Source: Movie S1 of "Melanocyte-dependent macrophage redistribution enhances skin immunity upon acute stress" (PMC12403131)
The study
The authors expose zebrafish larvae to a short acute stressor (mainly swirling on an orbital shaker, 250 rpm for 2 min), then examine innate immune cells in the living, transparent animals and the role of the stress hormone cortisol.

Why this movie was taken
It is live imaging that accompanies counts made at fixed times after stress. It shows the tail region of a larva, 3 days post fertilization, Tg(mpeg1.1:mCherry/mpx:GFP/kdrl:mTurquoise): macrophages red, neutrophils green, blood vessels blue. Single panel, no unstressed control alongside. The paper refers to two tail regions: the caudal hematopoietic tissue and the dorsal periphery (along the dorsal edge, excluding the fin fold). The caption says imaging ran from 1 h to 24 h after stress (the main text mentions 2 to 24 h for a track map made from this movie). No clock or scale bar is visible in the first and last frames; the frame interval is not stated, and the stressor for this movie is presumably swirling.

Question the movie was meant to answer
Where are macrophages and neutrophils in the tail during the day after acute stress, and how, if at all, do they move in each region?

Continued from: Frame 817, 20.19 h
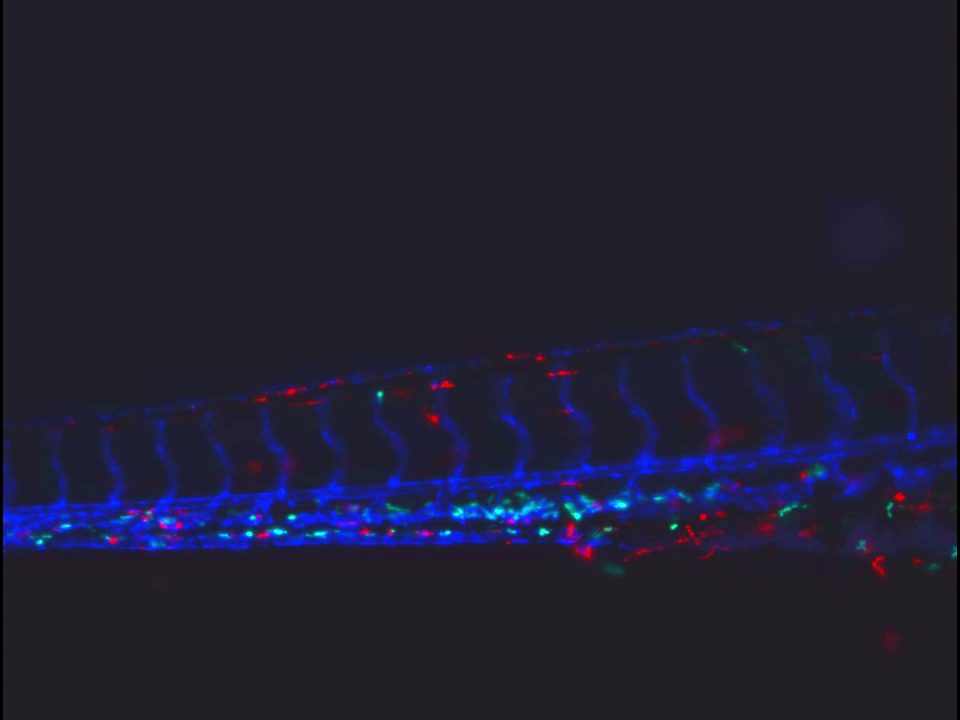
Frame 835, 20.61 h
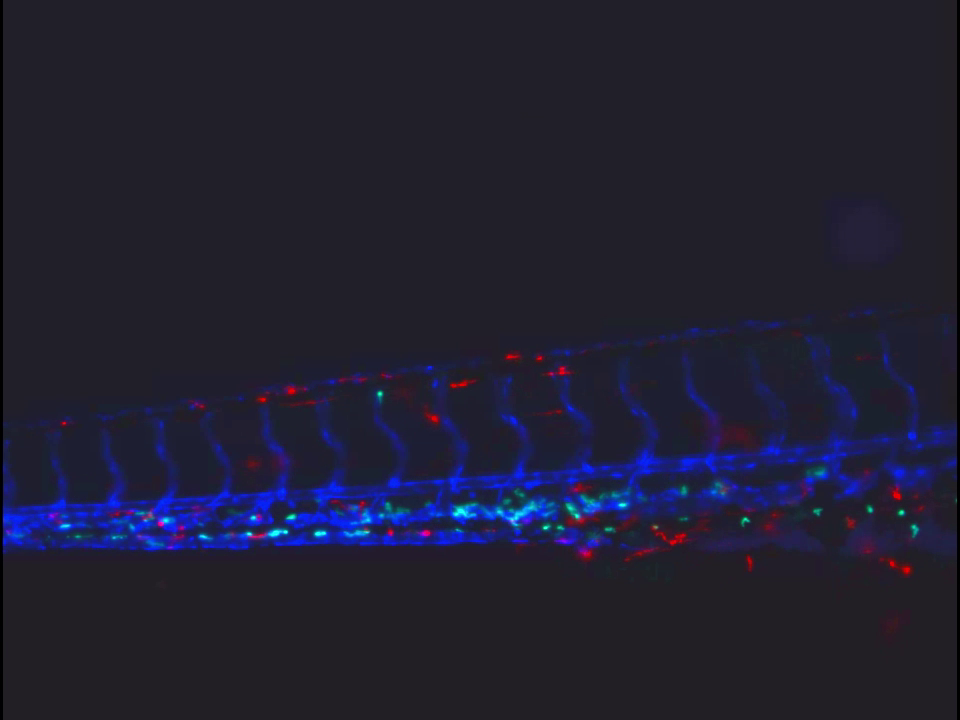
Neutrophils in the tissue ventral to the plexus are actively crawling, while the reservoir stays full. One mpx-positive cell near the gut moves tailward by roughly two-thirds of a segment in 25 minutes, going from stretched to bent by 20.54 h and then compact, as amoeboid cells do. Another seems to come into focus beside a branched mpeg1-positive macrophage at 20.47 h, then turns dorsally within minutes, so their contact, if any, is brief. The blurred neutrophil below the yolk extension drifts headward and fades by 20.61 h, probably leaving focus. These differing directions look more like local roaming than recruitment to one site.

Macrophages there remodel too: one, probably an elongated cell from nearby, stands upright at the fin base by 20.54 h.

Dorsally, the settled neutrophil has not moved, while the headward one vanishes by about 20.4 h, so it was a brief visit or went out of focus. A thin macrophage, perhaps the somite cell that had paused, stretches tailward from its vessel, and another slides headward off a vessel top, without net dorsal accumulation.

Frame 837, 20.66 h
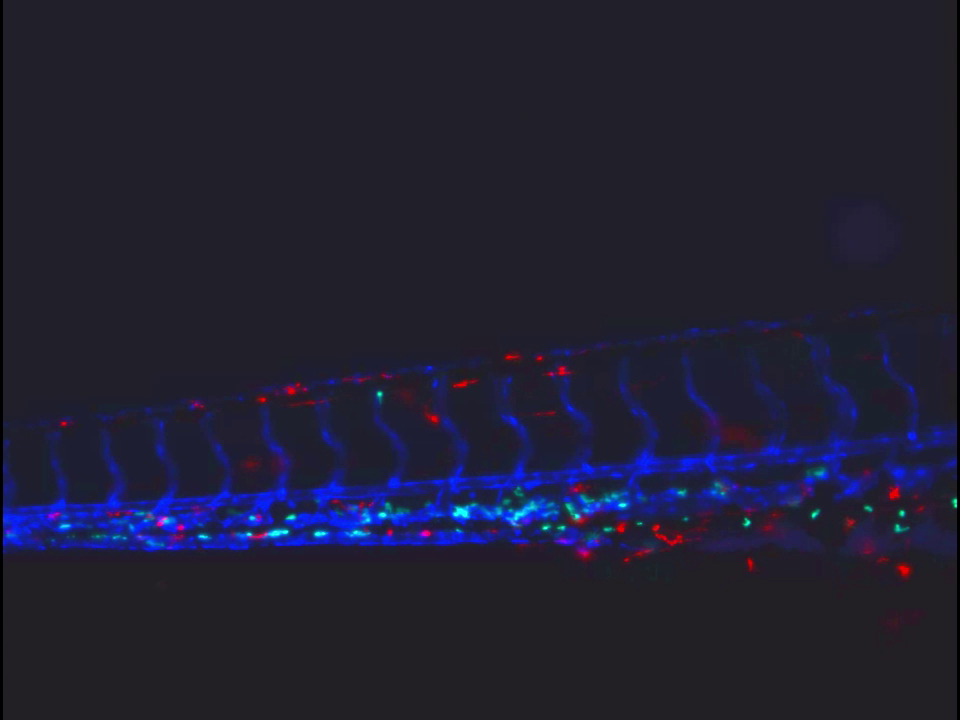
Over these three minutes or so, leukocytes ventral to the plexus mainly change shape, while the dorsal periphery and the neutrophil reservoir barely change. An elongated mpeg1-positive macrophage in the ventral fin pulls in its extension and becomes compact, and the slender cell near the rear of the yolk extension also shortens. Both fit actomyosin-driven retraction between bouts of probing. Close by, a macrophage that was only a dim streak is now bright and rounded beside a mpx-positive neutrophil. It probably contracted or came into focus, and this says little about contact between them.

Near the gut, one neutrophil shifts tailward by about a fifth of a segment while its neighbour hardly moves, and another appears at the headward edge of view, so roaming remains uncoordinated.

The settled dorsal neutrophil stays in place. The thin somite macrophage creeps only slightly tailward, and dorsal-edge macrophages do not increase, so exchange between the two regions is not evident here.

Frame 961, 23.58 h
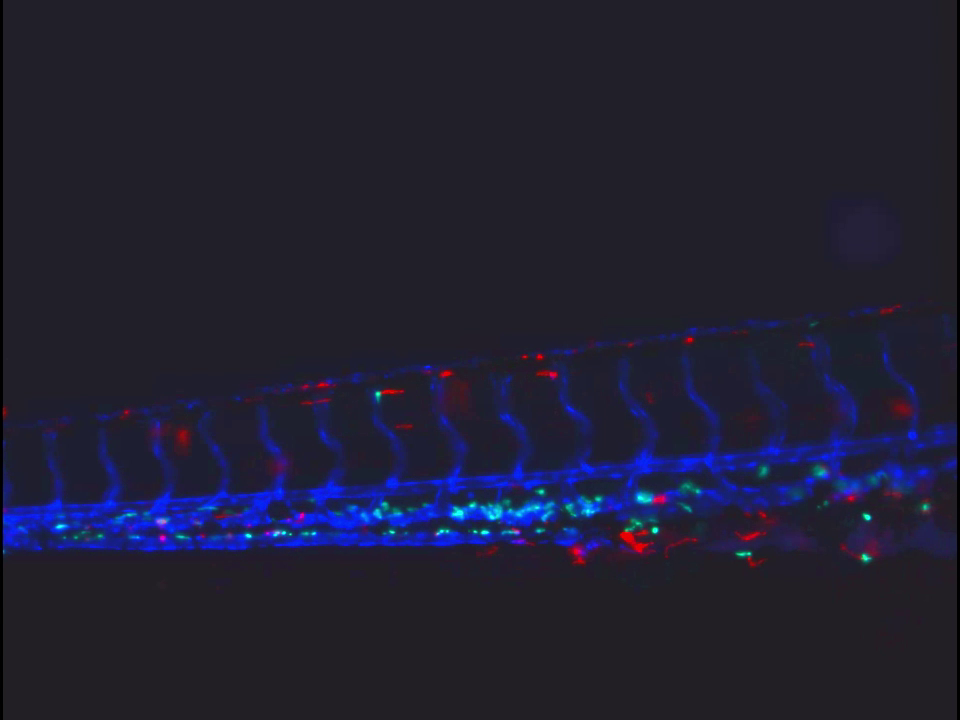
Neutrophils again appear to pass through the intersegmental vessels, and macrophages become fewer in the plexus as they crowd the tissue around the yolk extension. At 22.64 h, stretched mpx signals lie along two neighbouring vessels and the dorsal vessel nearby; at 23.11 h another lights the lower part of a more headward vessel. Each is present in one image and gone within about three minutes, like the streaks at 15 to 17 h, so carriage in blood is more likely than crawling along the endothelium. Direction is unresolved, and the neutrophil reservoir stays full.

In the plexus, distinct mpeg1 signals fall from about 27 to 20 by 23 h while neutrophils there stay sharp, so focus alone is an unlikely cause. Ventrally, macrophages regroup into a large branched cluster near neutrophils at the rear of the yolk extension by 23.1 h; some may have come from the plexus, but no transfer was traced.

The thin somite macrophage crawls tailward about three segments by 22.4 h, then turns back about one. The settled dorsal neutrophil remains bright as a macrophage touches its tailward side at about 22.5 h and a stretched one reaches it from the headward side by 23.2 h, again without visible engulfment. Macrophages reappear along the headward dorsal edge, so its thinning was temporary.

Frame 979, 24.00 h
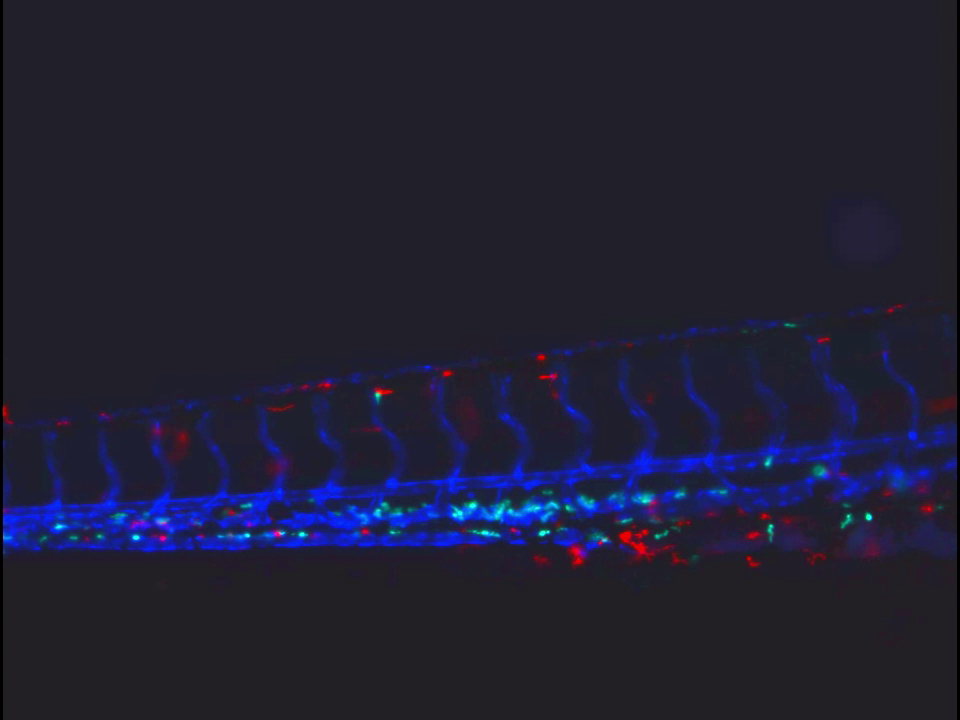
Neutrophils outside the plexus are crawling quickly while the reservoir stays full to the end. Ventrally, one mpx-positive cell stretched along the fin base bends by 23.86 h, then climbs dorsally as an upright, elongated body. Another moves tailward and then dorsally, while its rounded neighbour stays put. Such turns fit amoeboid roaming more than a shared cue.

At the branched macrophage cluster, mpx and mpeg1 signals overlap from about 23.72 to 23.86 h and then separate or fade. This could be contact, uptake or cells lying at different depths.

Dorsally, the faint neutrophil brightens, is joined by a second, fainter one, and after 23.86 h slides tailward by about a third of a segment, elongated along the vessel. That speed suggests crawling along endothelium, not carriage by flow. The settled neutrophil persists as its macrophage contracts against it.

Overall, the movie shows continual patrolling and sparse neutrophil visits, but without a control it cannot attribute them to stress or cortisol.

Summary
The caudal hematopoietic tissue serves as a neutrophil reservoir, while macrophages survey the tissue around it. About 70 distinct mpx signals fill this plexus throughout 1 to 24 h without net loss, as expected if retention (in other work, partly Cxcl12–Cxcr4) stays intact, although the stretch above the gut dims.

Mpeg1-positive macrophages alternate between stretched, branched and compact forms, probably through actin-driven crawling. Along the dorsal edge they gather and disperse without lasting increase. Over the somites, one crawls headward at about 3–12.5 h and another tailward at about 15–18 h, so no common direction emerges. One macrophage stays at or revisits an intersegmental vessel from about 7 to 17.5 h.

Dorsal neutrophils remain few. One settles at 2.4 h and fades under a macrophage by 6.5 h; another appears at 15.8 h and stays to the end. Between 3.6 and 23.1 h, about a dozen images show mpx signals on intersegmental or dorsal vessels that vanish by the next image, probably cells carried in blood. Late on, neutrophils and macrophages increase ventral to the plexus, while mpeg1 signals within it drop from about 27 to 16 between 22 and 24 h. Without a control, none of this can be attributed to stress or cortisol.

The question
The movie answers this partly. Neutrophils remain concentrated in the hematopoietic tissue, with only about zero to three clear cells dorsally (1.00, 9.75, 15.02, 20.61 and 24.00 h). Macrophages occupy both regions, the somites and the ventral tissue. Within the plexus, neutrophils shuffle, but crowding prevents tracking. Along the dorsal edge, macrophages mostly crawl locally along vessels, and neutrophils crawl one or two segments (6.7–9.4 and 13.9–14.4 h), visit briefly, or settle for hours (2.4–6.5 and 15.8–24 h). I saw no mass traffic between the regions, but brief streaks on intersegmental vessels (clearest at 15.25 and 22.64 h) suggest occasional transit in blood. The movie cannot show whether stress changed numbers or movement: it has no pre-stress frame or unstressed larva, and depth is unresolved.

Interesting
1. Two dorsal neutrophils arrest and meet macrophages with different outcomes. The first rounds up, then fades from 5.3 to 6.5 h under a macrophage; the second stays bright for over eight hours although macrophages lie beside it around 17 h and at 23.2–24 h. The first could be clearance of a dying cell, the second arrest with inspection. I am confident about persistence and fading, not about engulfment. Confocal imaging with a death reporter, plus macrophage depletion, would test this.

2. Macrophages form a large branched cluster near the rear of the yolk extension late on, with neutrophils nearby, as mpeg1 signals in the plexus fall. A local cue from the developing vent, microbes or mounting could attract them. The cluster is clear, but recruitment from the plexus is only moderately likely because no cell was traced across. Photoconverting macrophages and comparing unstressed, germ-free and differently mounted larvae would help.

3. Intersegmental vessels in the tailward third shift progressively tailward, by roughly 0.4 segment between 1 and 24 h, while headward ones barely move. The tail is probably elongating, so part of apparent cell displacement may be growth. I am fairly sure of the shift, less of its cause, since straightening could contribute. Measuring somite lengths in three dimensions and tracking cells relative to vessels would separate these.

